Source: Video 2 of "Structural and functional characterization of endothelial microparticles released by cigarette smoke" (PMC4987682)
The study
The authors expose cultured primary human lung microvascular endothelial cells, mice and mouse lung endothelial cells to cigarette smoke or its soluble extract, and compare them with ambient air controls. They study microparticles (small membrane-bounded particles outside cells) and also examine plasma from smokers and non-smokers.

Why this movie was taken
It is one of three time-lapse movies of living human lung microvascular endothelial cells in culture. Cells were transduced overnight with a plasma membrane-targeted red fluorescent protein (CellLight Plasma Membrane-RFP, BacMam 2.0), so red reports labelled membrane. The movies cover ambient air extract (control), 5% smoke extract (1 h) and 2% smoke extract (30 min). The file has no descriptive caption; from the figure order this is probably the 5% smoke extract movie, but that is not confirmed. Single panel, one colour. Frame interval and scale are not given, and no clock or scale bar is visible in the frames supplied.

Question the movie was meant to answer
How do the shape, edges and labelled membrane of the cell behave over the recording, and does anything change in the space around it?

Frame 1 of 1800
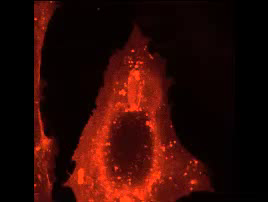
This lung microvascular endothelial cell is well spread and intact, with a thin lamella anchored to the dish around a single oval nucleus. In a capillary, such cells form a continuous barrier by joining edge to edge. Here a cell-free gap separates it from one neighbour, while a barely labelled haze beside its right flank may be a third, poorly transduced cell. Much of its margin is therefore free to extend, ruffle or retract. The membrane-targeted RFP marks the thin lamella but is strongest around the nucleus, which excludes it, and in scattered puncta. These are probably secretory-pathway membranes and endosomes or lysosomes, since membrane proteins are made, delivered and recycled through them. The elongated bright body capping the nucleus could be Golgi or stacked, folded membrane, and a short RFP-rich bar lies in the left lower lamella; the label alone cannot identify either.

In other cells, microparticles bud outward when calcium rises, lipid asymmetry is lost and the cytoskeleton lets go of the membrane (PMC3918691). The experiment asks whether smoke extract, probably 5% here, pushes the cell towards this. At this point the margin tapers into pointed corners with shallow scallops and a few fine projections, consistent with adhesion under tension, and I see no rounded blebs. Only one clear speck lies in the surrounding space, in the upper gap, giving a baseline for shedding, although exposure may already have begun.

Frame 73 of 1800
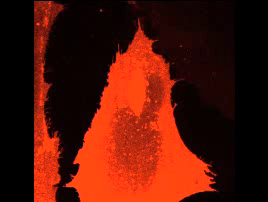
The cell keeps its spread, anchored shape, and its margin now resolves into many fine processes: a needle at the tip, a fringe at the lower corner facing the open gap, and similar spikes along the neighbour. Such processes are typically actin-filled filopodia or retraction fibres left attached to the dish. They appear in one step with a brightening of both cells and stay almost still afterwards, so I cannot say they grew.

New RFP delivery is unlikely to brighten two cells at once; higher gain, probably with focus closer to the dish, better explains this and the blurred nuclear outline now overlaid by membrane and puncta. The same step makes the haze beside the right flank clearer: it is a broad, dim sheet with its own concave edge, reaching the right upper flank of this cell. It is probably a third, weakly labelled cell, so this cell is less isolated than it first looked. The dim oval beside the capping body could be membrane lifted off the dish or a label-poor organelle.

No rounded blebs are visible. The speck already in the upper gap stays put, and the few fainter ones now visible are not evidence of shedding, because sensitivity has risen.

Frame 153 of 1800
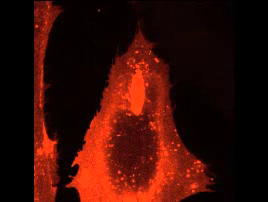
The cell holds its spread shape and anchored corners while its internal membrane traffic comes into view. RFP-bearing vesicles now stand out around the nucleus, in the right-hand lamella, and as ring-like clusters at the tip of the capping body. They are probably endosomes or lysosomes, the rings perhaps larger compartments labelled on their limiting membrane. Several in the lamella shift relative to one another, which suggests that transport continues.

I would not read this as a burst of endocytosis. Both cells dim abruptly and then more gradually, while the nucleus darkens and the marginal spikes fade in place. Lower gain and focus rising off the dish, with perhaps some bleaching, would unmask vesicles already there. The dim oval fades alongside the basal processes, which slightly favours a local gap in basal membrane contact over an organelle. The capping body stays intensely labelled, so it is dense, compact membrane.

No blebs or retraction appear, and no particles accumulate in the gap, although faint ones would now be missed.

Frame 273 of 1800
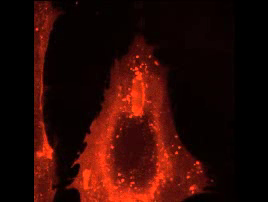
The cell draws in its apical needle while a different level of its internal membrane system becomes visible. The needle loses RFP step by step, from about a third of the lamella's brightness to near background, and almost all of this happens before the shared dimming at the end. Withdrawal of the tip therefore fits better than focus alone, although the thin process could also be leaving the focal plane. The scallops and hooked corner keep their places, so the retraction is local. The neighbour's corner also shrinks slightly, leaving a faint process in front of it.

The capping body, which looked solid, now shows an uneven, weaker interior between RFP-rich edges, with rounded vesicles clustered at its tip. Saturation probably hid its structure, and a folded sheet or large endolysosomal compartment with labelled limiting membrane fits as well as Golgi. The bar in the left lower lamella, masked while the signal was saturated, reappears, perhaps a surface fold.

Faint specks lie just beyond two margins, where spikes or beads were seen before, so they are probably process tips rather than released microparticles. The older upper-gap speck barely moves. A second is first seen at the field edge and then moves inward, so it probably entered from outside rather than budding here. I see no blebbing.

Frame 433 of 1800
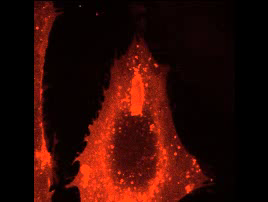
The cell remodels its free edge and internal membranes. Beside the apex, the lamella withdraws from a small shoulder, leaving a steeper flank. This develops gradually and the neighbouring corner holds, so it looks like local retraction between adhesions under actomyosin tension, though focus may contribute. The neighbour's corner facing the gap draws back as well, and the dim branched process left in front of it is probably a retraction fibre still attached to the dish.

RFP-bearing vesicles keep rearranging: the ring cluster above the capping body loosens, and one vesicle now lies nearer the apex. A short tubule-like streak at the nuclear edge appears mid-interval, and a compact cluster later sits there, as remodelling endosomes might do. The left lamellar bar gradually swells at one end into a rounded head. A mobile fold, an endosomal compartment or a protrusion from the dorsal surface could do this; it lies within the cell outline, which does not exclude a dorsal bleb. The capping body fills in again, probably from focus or saturation.

The specks beyond the lower corners now nearly meet spikes, supporting process tips. The two upper-gap specks drift only slightly. Both could be free particles, but neither was seen leaving a cell.

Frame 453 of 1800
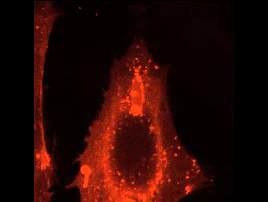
The cell stays spread, and what changes is which membrane can be seen: both cells dim in one late step and the haze of puncta thins, as expected from lower gain, probably with focus moving up from the dish; image compression adds to the smoothing.

The left lamellar patch now resolves into a smooth, RFP-rich bulb on a narrow stalk. Its head was already rounded in the same place, so its outline was probably unmasked rather than formed now. It could be a tubulated endosomal compartment or a stalked protrusion from the dorsal surface, which would be a candidate for outward budding. It still looks attached to its stalk.

The capping body again shows a bright rim around a weaker interior with rounded, membrane-rich bodies, favouring a compartment or folded stack over a solid mass. The scalloped margin and lamellar vesicles largely hold position, and no new particles appear in the gap, though dim ones could be missed.

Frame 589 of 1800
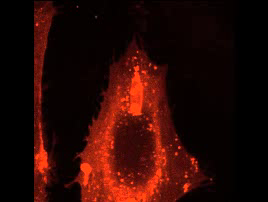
The cell starts to pull in its lower-left corner while its membrane-rich structures reshape locally. The margin there steps inward, and the corner's process thins to a narrow neck between the lamella and a slightly swollen tip, as a retraction fibre does when the body of a cell withdraws from a firm adhesion. Higher up, the left margin becomes a more pointed comb, with shallow arcs between persistent spikes, consistent with tension between adhesions. The neighbour withdraws too, its bright labelled area facing the gap shrinking by roughly a tenth.

The stalked bulb in the left lamella changes from a near-sphere to a broad, lopsided head with a shoulder, then rounds up partly by the end. It stays on its stalk throughout, so this is deformable membrane, either a tubulated compartment or a dorsal protrusion, and I see no pinching off or release.

Above and beside the nucleus, small RFP-bearing puncta give way to fewer, larger bodies flanking the capping body. Endosome clustering or fusion could do this, though a focus shift could mimic it. The capping body narrows and its weaker interior fills in gradually, probably again from focus or saturation.

The two upper-gap specks move apart late in the interval, strengthening the case for loose particles, but their source remains unknown and no others accumulate.

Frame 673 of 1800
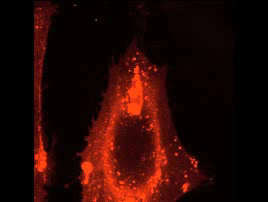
The cell withdraws from its lower-left adhesion and leaves membrane on the dish. The thin process there loses its neck: only a faint thread soon joins the lamella to the swollen tip, which stays where it was as an isolated RFP-bearing spot. Most of the label was already going while both cells brightened, so dimming is not the cause. This is how a retraction fibre strands its tip when the cell pulls away, and the remnant is membrane outside the cell that did not come from a bleb.

The cell's thick internal membranes now appear as rounded lobes. The capping body changes from a tapered block to lobes around a weaker interior, with a bulge on its left flank, then stays much the same. The left lamellar bulb rounds up again on its stalk, and late on the neighbour's bright patch also resolves into rounded bodies. Swelling or fusing endosomes could do this. However, the lobes first appear as both cells dim and puncta clear from the nucleus, so a higher focal plane may simply expose their rounded tops. The apex and right shoulder sit slightly nearer the nucleus, perhaps by mild withdrawal.

The two upper-gap specks drift further apart, consistent with loose particles. No bleb pinches off and no particles accumulate.

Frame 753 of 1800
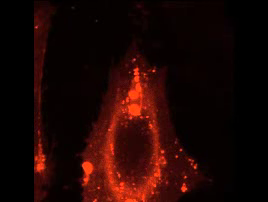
The cell's capping body now looks like a chain of separate rounded bodies, largest next to the nucleus and smaller toward the apex, beside a thin RFP-rich strand. These separate as both cells dim, merge when signal returns, then separate again. Progressive swelling or fusion would not reverse this way, so changing gain or focus is more likely exposing bodies already present. The arrangement favours clustered vacuole-like compartments, perhaps endolysosomes, or rounded folds of surface membrane over a Golgi ribbon.

The lateral spikes also return in place during the brighter spell, so they had not retracted. The lower-left process does not return: its tip remains on the dish as an isolated spot, which confirms that this corner has withdrawn.

Smaller vesicles do rearrange: scattered puncta at the nucleus's upper right become a tighter cluster that persists through the brightness changes, and a short row assembles beneath the capping body. Endosome transport or clustering could explain both. The stalked bulb becomes lopsided again above a thinner, beaded stalk but stays attached. The two gap specks shift only slightly, with no visible budding or accumulation of particles.

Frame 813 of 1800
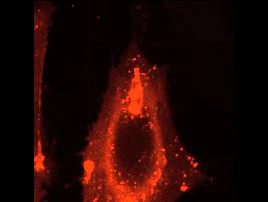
The cell keeps its anchored outline while its vesicles redistribute around the nucleus. A short RFP-rich streak on the nucleus's left edge gives way to a row of separate puncta, as a tubular endosome breaking up or vesicles moving along might do. Vesicles on the opposite flank merge into a brighter patch, and puncta appear over the lower nucleus at the end. The perinuclear membrane brightens too, so part of this may be focus or gain.

The capping body's rounded lobes merge again in two stages, and the neighbour's patch fills in similarly, supporting reversible masking rather than fusion. The stalked bulb narrows to a teardrop but remains attached.

Changes come in steps between near-identical stretches, so each recorded image is probably held for many frames; the "abrupt" changes I noted earlier say little about true speed.

The right-hand gap speck drifts further than its companion, consistent with a loose particle. I see no budding or accumulation.

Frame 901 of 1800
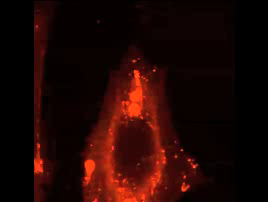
The cell keeps sorting its internal membranes behind a nearly still margin. The marginal spikes and apical tip hold their places, while RFP-bearing puncta shift around the nucleus. Several over its lower right disperse, leaving one that persists, and the upper-right cluster spreads into a strip along the nuclear edge. This fits endosome transport, although the label cannot identify the carriers.

In the last step both cells dim, and the capping body's rounded lobes re-emerge, supporting reversible masking. The blurred spikes and missing fine puncta of that step are mostly image compression and say nothing about retraction. Beside the capping body, small bodies look ring-like, and a compact vesicle in the right lower lamella becomes hooked: tubulation, or a hollow compartment whose rim is now exposed. The stalked bulb broadens but stays attached.

Beyond the right shoulder, the faint third cell no longer reaches the flank: a darker strip now separates them, so its edge has probably drawn back. One gap speck shifts slightly toward the cell, and its companion stays near the field edge until the final smoothed image hides it. No budding or accumulation is visible.

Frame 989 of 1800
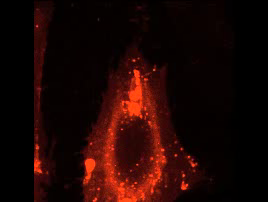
The cell's membrane carriers reorganise while its outline changes little. A thin RFP-rich strand joins the capping body's upper part to a vesicle near the right shoulder, where separate puncta lay before, and lasts to the end of the interval. This fits an endosomal tubule or vesicles strung along a cytoskeletal track, though a surface fold is possible. Puncta along the nucleus's upper-right edge regroup, and one appears over its upper left late on and stays. The hooked vesicle in the right lamella becomes compact again, so its hook was reversible.

The spikes and fine puncta are back in place at once, as expected when only image compression had hidden them. The capping body's lobes merge more slowly, again probably masking. The stalked bulb rounds up above a narrower neck but remains attached.

The gap speck reverses its small shift, as a loose particle could. Faint membrane traces beyond the apex, in line with its former needle, may be residual process or debris, and the tip stranded by the lower-left corner stays put. I see no budding or particle accumulation.

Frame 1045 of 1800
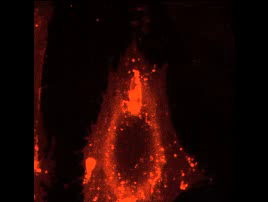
The cell's endosome-like carriers keep exchanging positions. The RFP-rich strand between the capping body and the right-shoulder vesicle weakens into puncta joined by a faint line. It is breaking up or dimming rather than gone, which fits a thinning tubule or a passing file of vesicles better than a stable surface fold. Over the lower nucleus, scattered puncta give way to a close pair that turns and elongates, while faint new ones appear beside it. These carriers probably lie above or below the nucleus, and transport seems to continue.

The stalked bulb becomes a teardrop as its neck broadens into its head, the reverse of pinching off. The capping body's lower lobes merge again, probably by masking. The apical tip sharpens slightly, perhaps from focus.

In the neighbour, a punctum separates from the bright patch but appears to stay within its lamella, so I would not call this shedding. The gap speck barely moves, and no particles accumulate.

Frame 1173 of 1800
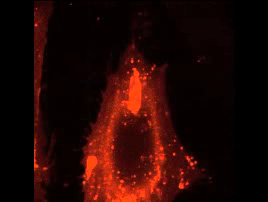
The stalked bulb gives up the end of its tail, the clearest change in this interval. The tail tapers toward the left margin, and its end becomes a separate RFP-rich bead at the cell edge as the tail shortens above it. A tubule breaking into vesicles could do this, as could a surface fold under tension leaving a knot at an adhesion. The bead stays on the margin, so it has not been released. The bulb's head goes from a teardrop to a flat-topped, lopsided shape.

Endosome-like carriers keep shuffling. The close pair over the lower nucleus is lost early, before both cells briefly dim, and as signal returns different puncta occupy its lower right. The cluster on the nucleus's upper-right edge thins to scattered puncta over several steps. Both fit continued transport, although carriers moving in and out of focus would look similar.

In the last step the apical needle and the right shoulder's hooked tip sharpen, while the capping body's lobes and the small loop on its flank fill in. This again suggests focus nearer the dish or higher gain, rather than new protrusion or fusion.

Beyond the right shoulder, a loose group of specks becomes clearer. It sits at the border of the faint third cell, so it probably belongs to that cell's edge rather than being free particles.

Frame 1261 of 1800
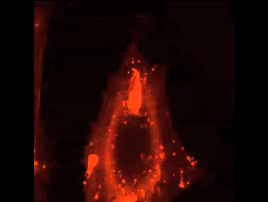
The cell makes only local adjustments for most of this interval. The small RFP-bearing group over the nucleus's lower right stays in nearly the same place, so these carriers are probably paused or tethered. Below them, puncta along the lower nuclear edge regroup modestly, and in the right lamella a file of puncta now leads into the compact vesicle, perhaps a short tubule or carriers on a shared track.

The stalked bulb first rounds into a teardrop, then broadens again, and remains attached. The bead at the end of its former tail keeps its place at the left margin.

In the last step the spikes, apical needle and fine puncta blur and the specks in the gap disappear, while larger vesicles hold position and overall brightness hardly changes. This is loss of fine detail through image compression, not retraction, membrane loss or particles leaving. Before that step the specks had moved little. I see no budding or particle accumulation.

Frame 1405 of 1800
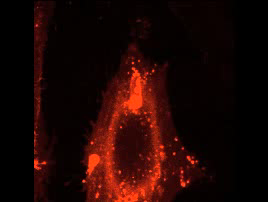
The cell's endosome-like carriers resume exchanging positions. The group over the nucleus's lower right, which looked paused or tethered, thins early and leaves a few separate puncta, so any pause was temporary. Smaller puncta now dot the lower nuclear edge, and the right-lamella vesicle becomes hooked again, as a compartment that repeatedly tubulates might do.

In the neighbour, the punctum that separated earlier is joined to its bright patch late on by a branched, RFP-rich extension. This suggests an intracellular compartment or surface fold rather than a particle being released. The capping body's weaker interior and lobes re-emerge gradually, without strong dimming, so some real rearrangement is possible alongside masking. The stalked bulb rounds up but stays attached.

Below it, the left margin draws slightly inward past the bead, which does not move and begins to stand out from the edge, as membrane held at an adhesion would. Spikes and gap specks are in place again, and the specks beyond the right shoulder remain close to the faint third cell's border. I see no budding or accumulation.

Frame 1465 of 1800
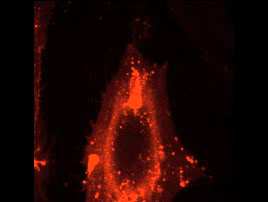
The cell stays anchored while its endosome-like carriers regroup around the nucleus. Loose puncta beneath the capping body are replaced about midway by a short RFP-rich spur pointing over the nucleus, which then persists. A tubule drawn out of the compartment or vesicles docking in line could produce it, and masking is less likely because nearby puncta stay resolved. Over the nucleus's lower right, a faint curved strand later appears between separate puncta, perhaps a short tubule, while the puncta at the upper-right edge form a looser group.

The right-lamella vesicle becomes compact again beneath a short file of puncta, supporting repeated, reversible remodelling. The capping body's lobes partly merge, and the stalked bulb broadens to a flatter top without detaching.

A faint line now runs from the apex toward the traces beyond it, favouring residual needle over debris, while some lateral spikes dim in place. The neighbour's branched extension stays joined to its patch. The upper-gap speck barely moves, and I see no budding or clear accumulation of particles.

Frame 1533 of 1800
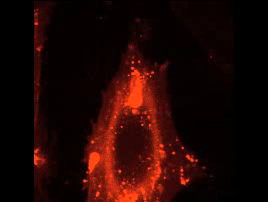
The cell keeps exchanging endosome-like carriers. The curved strand over the nucleus's lower right is replaced early by separate puncta, which hold briefly and then give way to a different, sparser set. A short-lived tubule could break up this way, as could carriers crossing the focal plane.

The spur beneath the capping body thickens and ends as a rounded, RFP-rich body separated by a narrow dark line. Its spur form was temporary. A docked vesicle or a tubule rounding up fits; compression thins the fine puncta in the last step, but this separation is visible apart from that.

At that step, the neighbour's branched extension collapses into a blurred, compact patch, and the dim branched process in front of it is fading too, so the neighbour is probably withdrawing further, though focus may contribute. The stalked bulb gradually rounds into a teardrop but stays attached, and the right-lamella vesicle hooks again.

Lateral spikes return in place early, arguing against retraction there. Beyond the right shoulder, one speck sharpens and shifts slightly away from the cell. It keeps to the border of the faint third cell, so that cell's receding edge carries it more plausibly than free drift does. I see no budding or accumulation.

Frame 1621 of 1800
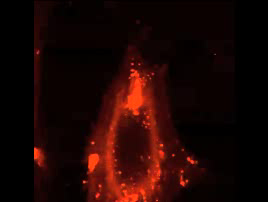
The cell keeps regrouping its endosome-like carriers. The set over the nucleus's lower right, including a short streak, is replaced early by a few separate puncta. Puncta along the upper-right edge later draw into a tighter cluster, consistent with ongoing transport, though out-of-focus carriers could be missed.

The rounded body beneath the capping body flattens sideways, then becomes compact again as the dark line between them closes. Re-docking or fusion could do this, as could saturation, so the separation was not lasting. The stalked bulb shifts from a teardrop to a broader, squarer head, still attached.

The neighbour loses most of its thin lamella and dim branched process facing the gap, leaving a compact bright patch, so its edge is probably withdrawing.

Spikes, apical traces and fine puncta fade only in the last step, while large vesicles hold position and the cell does not darken, so loss of detail from compression is likelier than retraction.

The speck beyond the right shoulder moves steadily away, still at the receding border of the faint third cell. In the upper gap, one speck has dimmed gradually until it is hard to see, while its companion near the field edge remains; it is not a new arrival. I see no budding or accumulation.

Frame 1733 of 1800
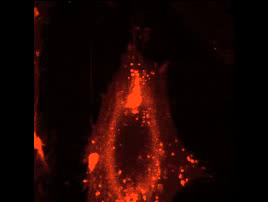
The clearest remodelling is now in the neighbour. Its rounded membrane patch draws out over several steps into a wedge with a tapering tail toward its lower corner. This happens after the main cell's spikes and fine puncta have returned, so recovered image detail alone is a poor explanation. Little of its thin lamella remains beyond the wedge, so withdrawal of the neighbour's margin is likely, although a surface fold pulled along a tensed edge or an elongating compartment could look similar. A second RFP-rich patch brightens higher on its edge late on, perhaps by the same process or by entering focus.

In the main cell, the stalked bulb narrows again to a teardrop but stays attached. The upper-right nuclear cluster loosens into separate puncta, and the hooked right-lamella vesicle resolves into a short file of rounded bodies, consistent with reversible endosome remodelling.

The speck beyond the right shoulder moves mostly apexward and dims, still at the border of the faint third cell, so it is probably attached to that retreating edge. I see no budding or accumulation.

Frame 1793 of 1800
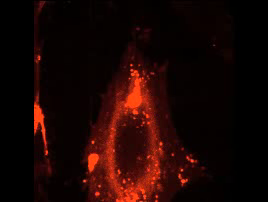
The neighbour is remodelling most, and its edge now probably withdraws between adhesions. Its RFP-rich wedge shifts apexward in two main steps. The first comes with brightening; in the second, as both cells dim, the wedge forks and leaves a thin, beaded tail reaching toward the lower corner, with a dark space between its limbs. The bulk moves while the tail stays drawn out, so I now favour actomyosin-driven withdrawal leaving a retraction fibre over an elongating compartment. In other cells, swollen vesicles can grow on such fibres and are left behind when the fibres break (PMC9023195). The bead here still lies on the tail, with a faint strand beyond, so it has not been released.

The main cell holds its outline. Its stalked bulb broadens to a lopsided head but remains attached, the bead below it still touches the left margin, and the right-lamella file draws back into a hook. Spikes fade only at the shared dimming, so retraction there is unsupported. The speck beyond the right shoulder moves slightly apexward with the faint third cell's edge. I see no budding or accumulation.

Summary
Endothelial cells hold their spread shape by balancing adhesion against actomyosin tension, while endosomes recycle membrane. Membrane-targeted RFP marks the surface and, probably, endosomes, lysosomes and Golgi. The file holds about 60 recorded images for 30 frames each, with no time scale, so times are frame numbers.

At frame 1 the cell is broad, with a long apex. The apical needle withdraws by about frame 241 and the apex continues back by roughly half a nuclear width. The lower-left corner pulls in between 451 and 661, leaving its tip on the dish. The cell's visible area falls about 16% by 901 and then holds, and the nucleus narrows by about 15%. Both neighbours withdraw too: the bright one loses much of its visible lamella and ends as a forked wedge with a beaded tail (1621–1793), and the edge of a very faint third cell recedes from the right flank.

RFP-bearing vesicles regroup throughout. A bar present at frame 1 swells into a stalked bulb by 453. The end of its tail becomes a bead at the left margin by about 1081; the bulb itself persists. The capping body's lobes come and go partly through focus or saturation.

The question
The movie answers this partly. The cell narrows as its apex and left edge withdraw (frames 1, 453, 901), while many lateral spikes stay in place. Labelled membrane keeps rearranging (453, 1405, 1793), but much brightness change is shared by both cells, and several abrupt losses of fine detail (901, 1261, 1621) are compression. The surrounding space gains no clear accumulation. Two upper-gap specks persist for most of the movie; one was there at frame 1 and the other came in at the field edge. The speck moving beyond the right shoulder (1081–1793) follows the third cell's edge. None was seen budding, but the cell does leave membrane behind at retracted tips. Dim particles could be missed. Edges also withdraw in the first movie, partly reversibly, and the cell in the third withdraws almost entirely, leaving branched fibres; since no file's condition is confirmed, no change can be attributed to smoke and microparticle release cannot be excluded.

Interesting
1. Retraction strands membrane: the lower-left tip stays on the dish after its neck thins away (589–673), traces lie beyond the withdrawn apex, and the neighbour's tail is beaded. This is a possible particle source distinct from blebbing; migrasomes grow on such fibres in other cells (PMC9023195). Confidence is high for remnants and low for migrasomes. Test with TSPAN4 labelling, interference reflection imaging and myosin inhibition.

2. The bulb's tail sheds a bead that stays fixed while the left margin draws in past it (1081–1793), still touching the cell. The bulb could be a dorsal protrusion or a tubulated endosome. I am confident that both persist and unsure what they are. Test with z-stacks, a membrane-impermeant surface dye and correlative electron microscopy.

3. The capping body's rounded lobes and the hooking right-lamella vesicle could be swollen, tubulating endolysosomes. Confidence is low for swelling, because lobes appear and merge as brightness changes, and moderate for vesicle remodelling. Test with LAMP1, Rab5 and Golgi markers at fixed focus and exposure, with an air-extract control.

